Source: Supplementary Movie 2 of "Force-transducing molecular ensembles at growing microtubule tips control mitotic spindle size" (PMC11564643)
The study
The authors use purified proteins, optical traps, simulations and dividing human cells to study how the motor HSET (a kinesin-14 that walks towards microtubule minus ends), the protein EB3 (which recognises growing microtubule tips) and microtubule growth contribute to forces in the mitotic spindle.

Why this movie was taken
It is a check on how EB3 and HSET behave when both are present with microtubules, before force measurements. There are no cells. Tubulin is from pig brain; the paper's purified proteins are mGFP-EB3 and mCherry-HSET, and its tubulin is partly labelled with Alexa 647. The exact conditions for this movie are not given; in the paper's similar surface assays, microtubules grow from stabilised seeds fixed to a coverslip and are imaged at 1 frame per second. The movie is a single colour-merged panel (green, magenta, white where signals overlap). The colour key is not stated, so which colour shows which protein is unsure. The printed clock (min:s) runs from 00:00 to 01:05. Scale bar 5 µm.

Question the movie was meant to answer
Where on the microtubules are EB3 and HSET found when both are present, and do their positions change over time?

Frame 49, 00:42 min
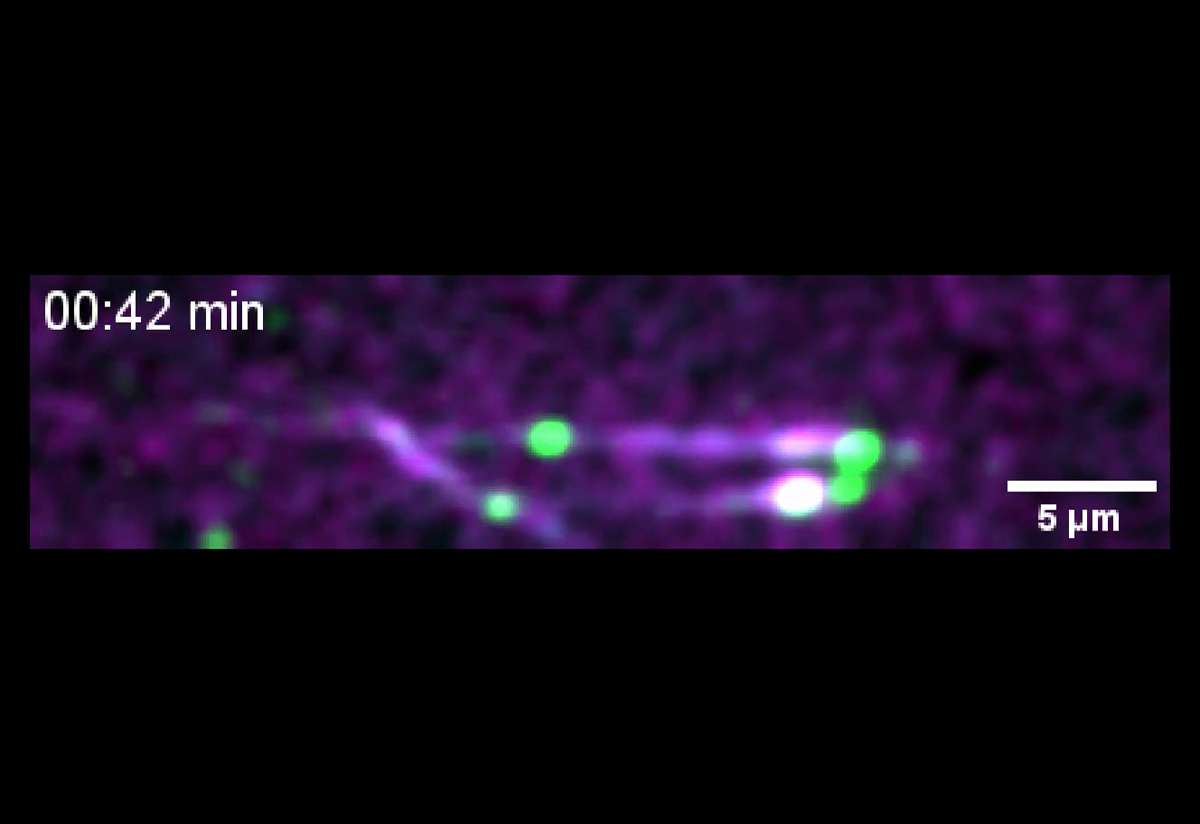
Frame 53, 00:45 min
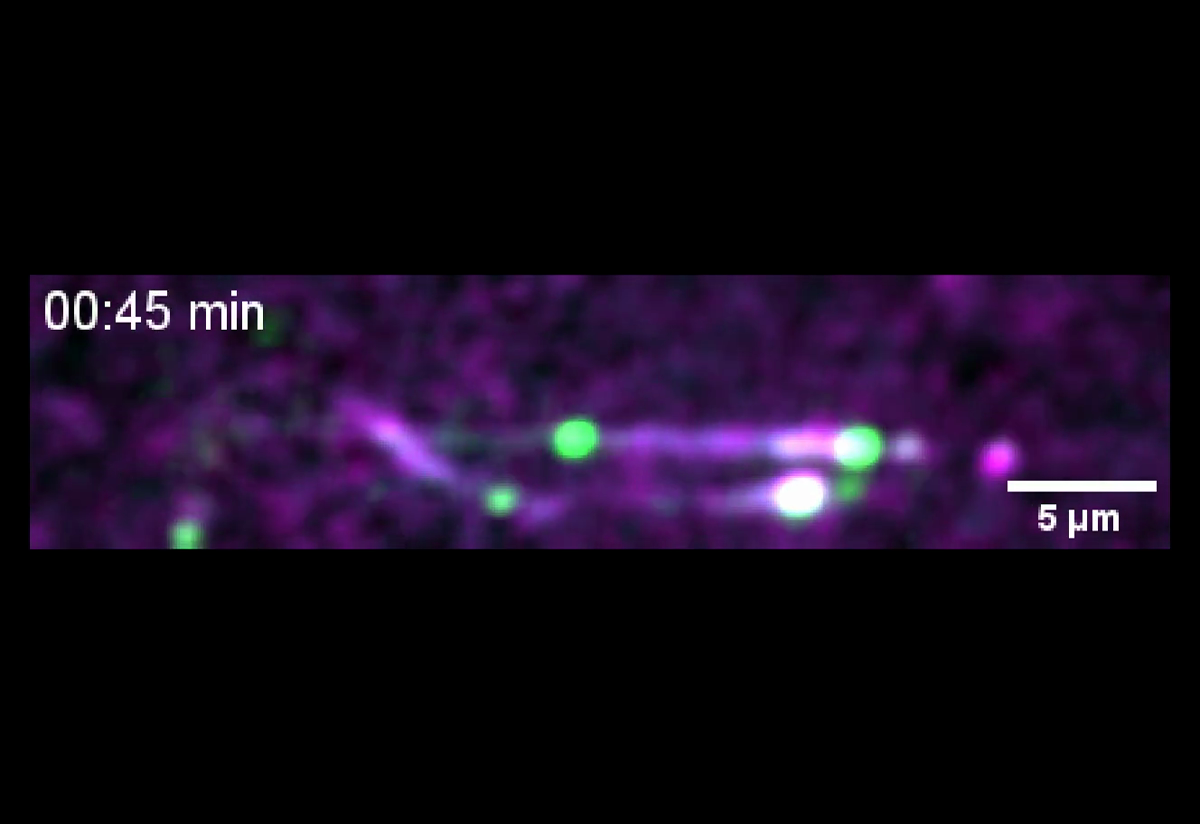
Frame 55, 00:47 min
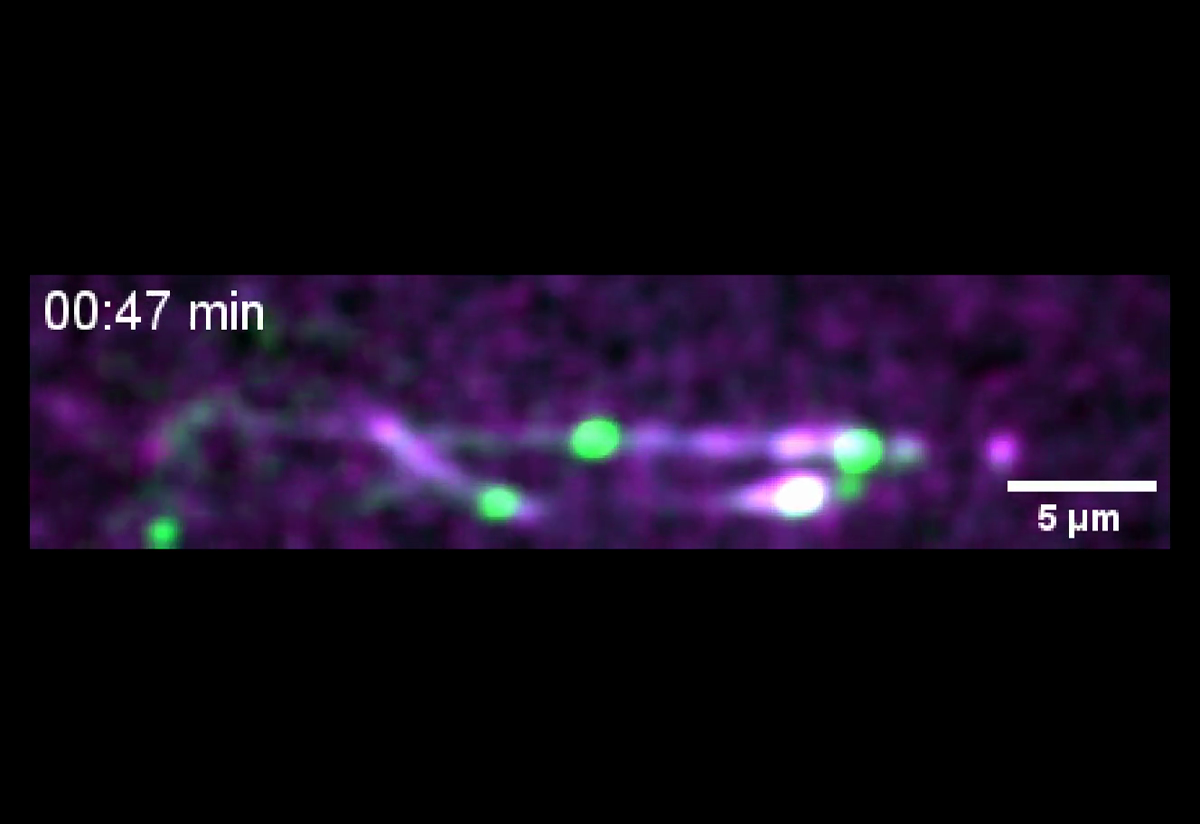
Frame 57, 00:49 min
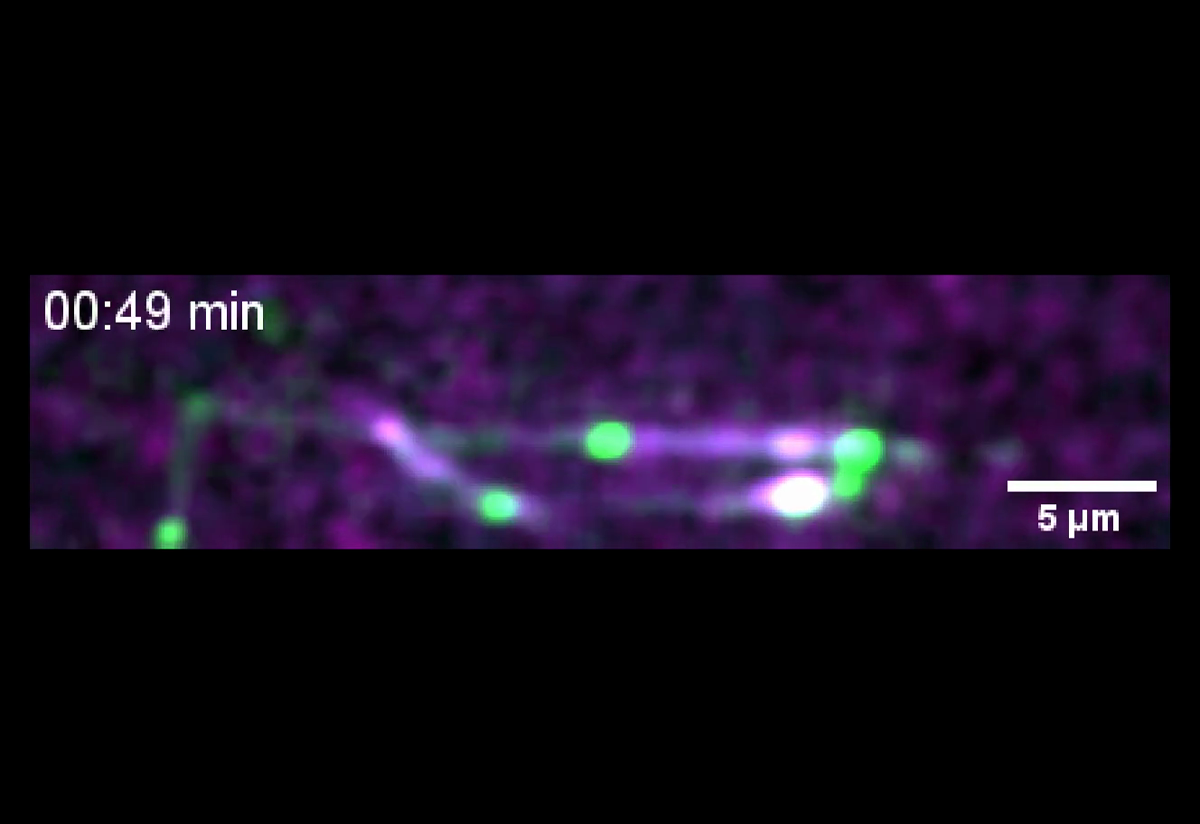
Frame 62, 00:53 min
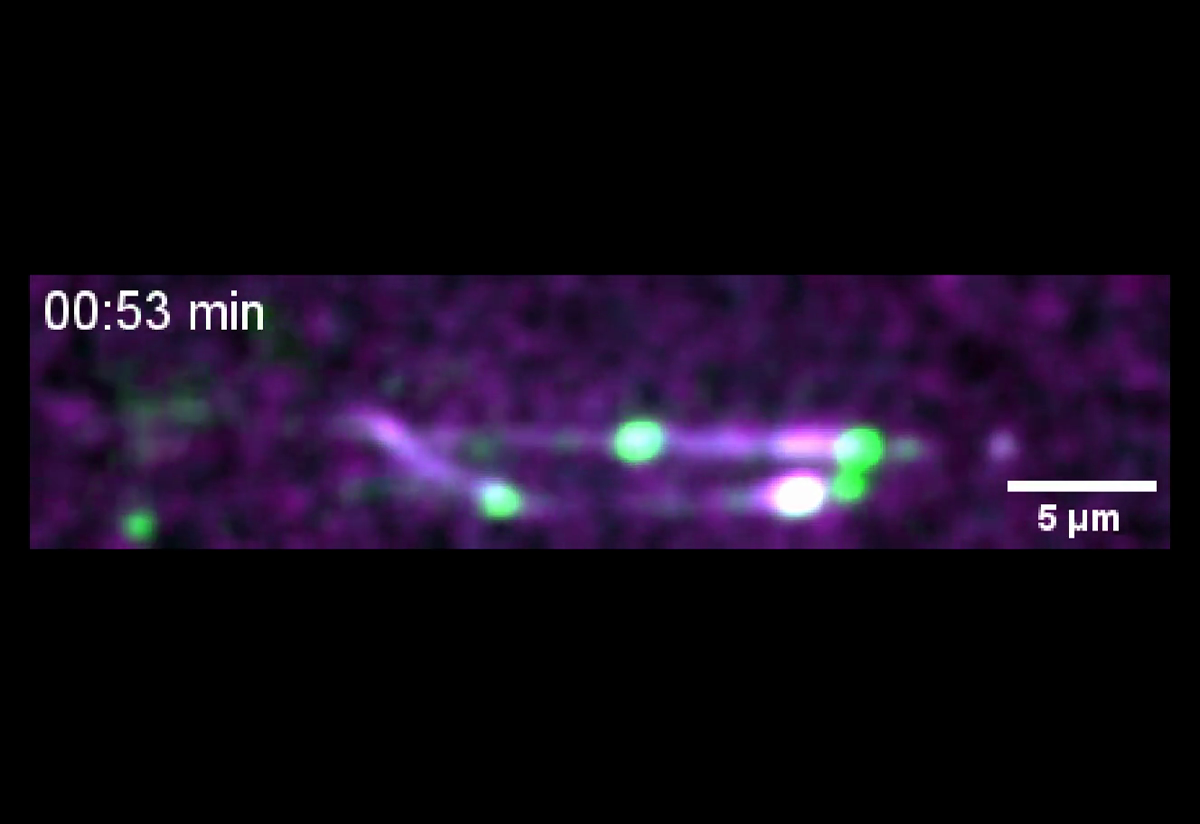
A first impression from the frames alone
Two filaments appear to zip together into one continuous HSET-lined arc. Frames: at 42 s an HSET-labelled extension beyond the stalled cluster points away from the mixed body's filament. By 44-46 s it has swung toward that filament. The stalled cluster then shifts gradually sideways, by roughly 0.6 µm between 38 and 65 s, the oblique microtubule goes from nearly straight to curved, and HSET label strengthens along the joining segment at 62-65 s. Known: HSET can crosslink and slide microtubules through its motor and tail. Inference: HSET crosslinks lengthen the overlap and bend the microtubule. If both facing ends are plus ends, this would be a small antiparallel overlap like those in a spindle. Thermal flexing is the main alternative, but the movement does not visibly relax back.

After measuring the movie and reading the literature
Two microtubules fall into line, possibly bundling
In one event, the loose end of a microtubule swings about and then steps into line with a neighbour while the join brightens, which looks like the motor-driven pairing the same paper already describes, although the cause was not tested.

What could not be tested comes first. The movie has no separate tubulin channel, no polarity marks and no HSET-free or tailless-HSET control, and it ends five unique frames after the event. Cause and permanence are therefore open.

What is seen is one event. The oblique microtubule has a fixed base and a loose outer extension that swings from the start. A green cluster moves inward along it and settles by about 41 s. Until 57 s it sits at one height with 1-2 pixels of jitter. Between 58 and 61 s it steps about 13 pixels towards the neighbouring microtubule, and it stays there in 5 of 5 remaining frames, with jitter of 0.3 pixels. The extension falls into line with the neighbour. Summed light across the join nearly doubles and exceeds all 58 earlier unique frames in 5 of 5. The first reader's gradual shift is thus a step.

Several measurements weaken the HSET explanation. All colours rise together. The bright oblique piece rises 1.18-fold and part of the upper line 1.37-fold, so focus or display may contribute. A static dot is too noisy to settle it. Before the step, frames with the extension in line are no brighter than the others, so alignment alone does not recruit signal.

Capture of a swinging tip by HSET crosslinks remains the best explanation, at about 65%. Movie 4 gives one clear parallel: wandering tips meet and HSET signal over the overlap more than doubles. That bright overlap later fades, so capture need not last. Movie 3 looked similar at first, but its microtubules stay crossed at a steep angle for about 50 s before lining up, and the link to the left bead is later not visible, so I do not count it. Movie 1 begins engaged. The count is 1 clear of 3. Sliding, overlap growth, active bending and antiparallel polarity are not shown.

The paper already reports this kind of event: tips engage with HSET and grow along each other with HSET enriched in the overlap, from 25 selected events, shown in Fig. 2 and Supplementary Fig. 2 and simulated in Supplementary Fig. 7. This particular event is not mentioned; the Movie 2 kymograph follows the upper microtubule. Search followed by alignment is also described in fission yeast, attributed mainly to kinesin-5. Nothing new in kind remains.

One practical caution: the upper cluster moves at 0.25 µm/s by the movie's bar but about 0.1 µm/s by the kymograph's, and the paper's HSET speeds reach only about 0.12 µm/s. The movie's bar is probably wrong, by about 2.5 times.

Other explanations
Thermal flexing without crosslinks (17%): the tip swings in the first 30 s too. Against: jitter drops and the join is brighter than in any earlier frame, but only 5 frames follow.
Focus or height change near the surface (12%): explains all channels rising and some other objects brightening. Against: does not by itself explain a 13 px sideways step, and one stretch of the upper line does not brighten (x0.88). It may add to capture.
EB3/HSET cluster acting as sticky or droplet-like glue (4%): the cluster sits at the bend. Against: alignment extends beyond it. Not testable here.
Buckling by growing tips (2%): no outward bow, and the white body stays at y 214-217. Reliable curvature could not be measured.
Display artefact alone: does not explain the movement, because static objects hold position.

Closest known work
PMC11564643 (source, opened), the nearest: same proteins, a similar surface assay, tip engagement with HSET-enriched antiparallel overlap. Nothing of kind is left as new; only this extra, unremarked example.
PMC6533735 (opened, passages): in fission yeast, microtubules pivot, meet obliquely and rotate into antiparallel bundles; favoured motor is kinesin-5 Cut7, and spindles reassembled without kinesin-14 Pkl1 or Klp2. Same search-then-align sequence; in cells, different motor.
PMC6198040 (opened, passages): purified human HSET organises dynamic microtubules into aligned or polar networks; bulk, not single captures.
PMC13308056 (opened, passages): condensates bundle microtubules by capillary forces; lists HSET as a conventional crosslinker. No EB3/HSET test in the passages retrieved.
PMC6037785, PMC5992172 (search results only, not opened): HSET-tubulin clusters; kinesin-14 tail and sliding.

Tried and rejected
Curvature against time: fits jump from 0.022 to 0.003 per px as the trace catches neighbours; no curvature claim. Overlap length: tips inseparable in the merged panel. Tubulin as blue minus red: qualitative only, since red and blue background correlate at 0.95 and bright objects saturate. Gradual drift: replaced by a step. Early cluster tracking before frame 37 picks other objects; not used. Static dot as a brightness reference: too noisy (red 10 to 129 before the step). Movie 3 as a repeat: withdrawn after closer viewing. Angle as a predictor of brightness: no relation before the step.

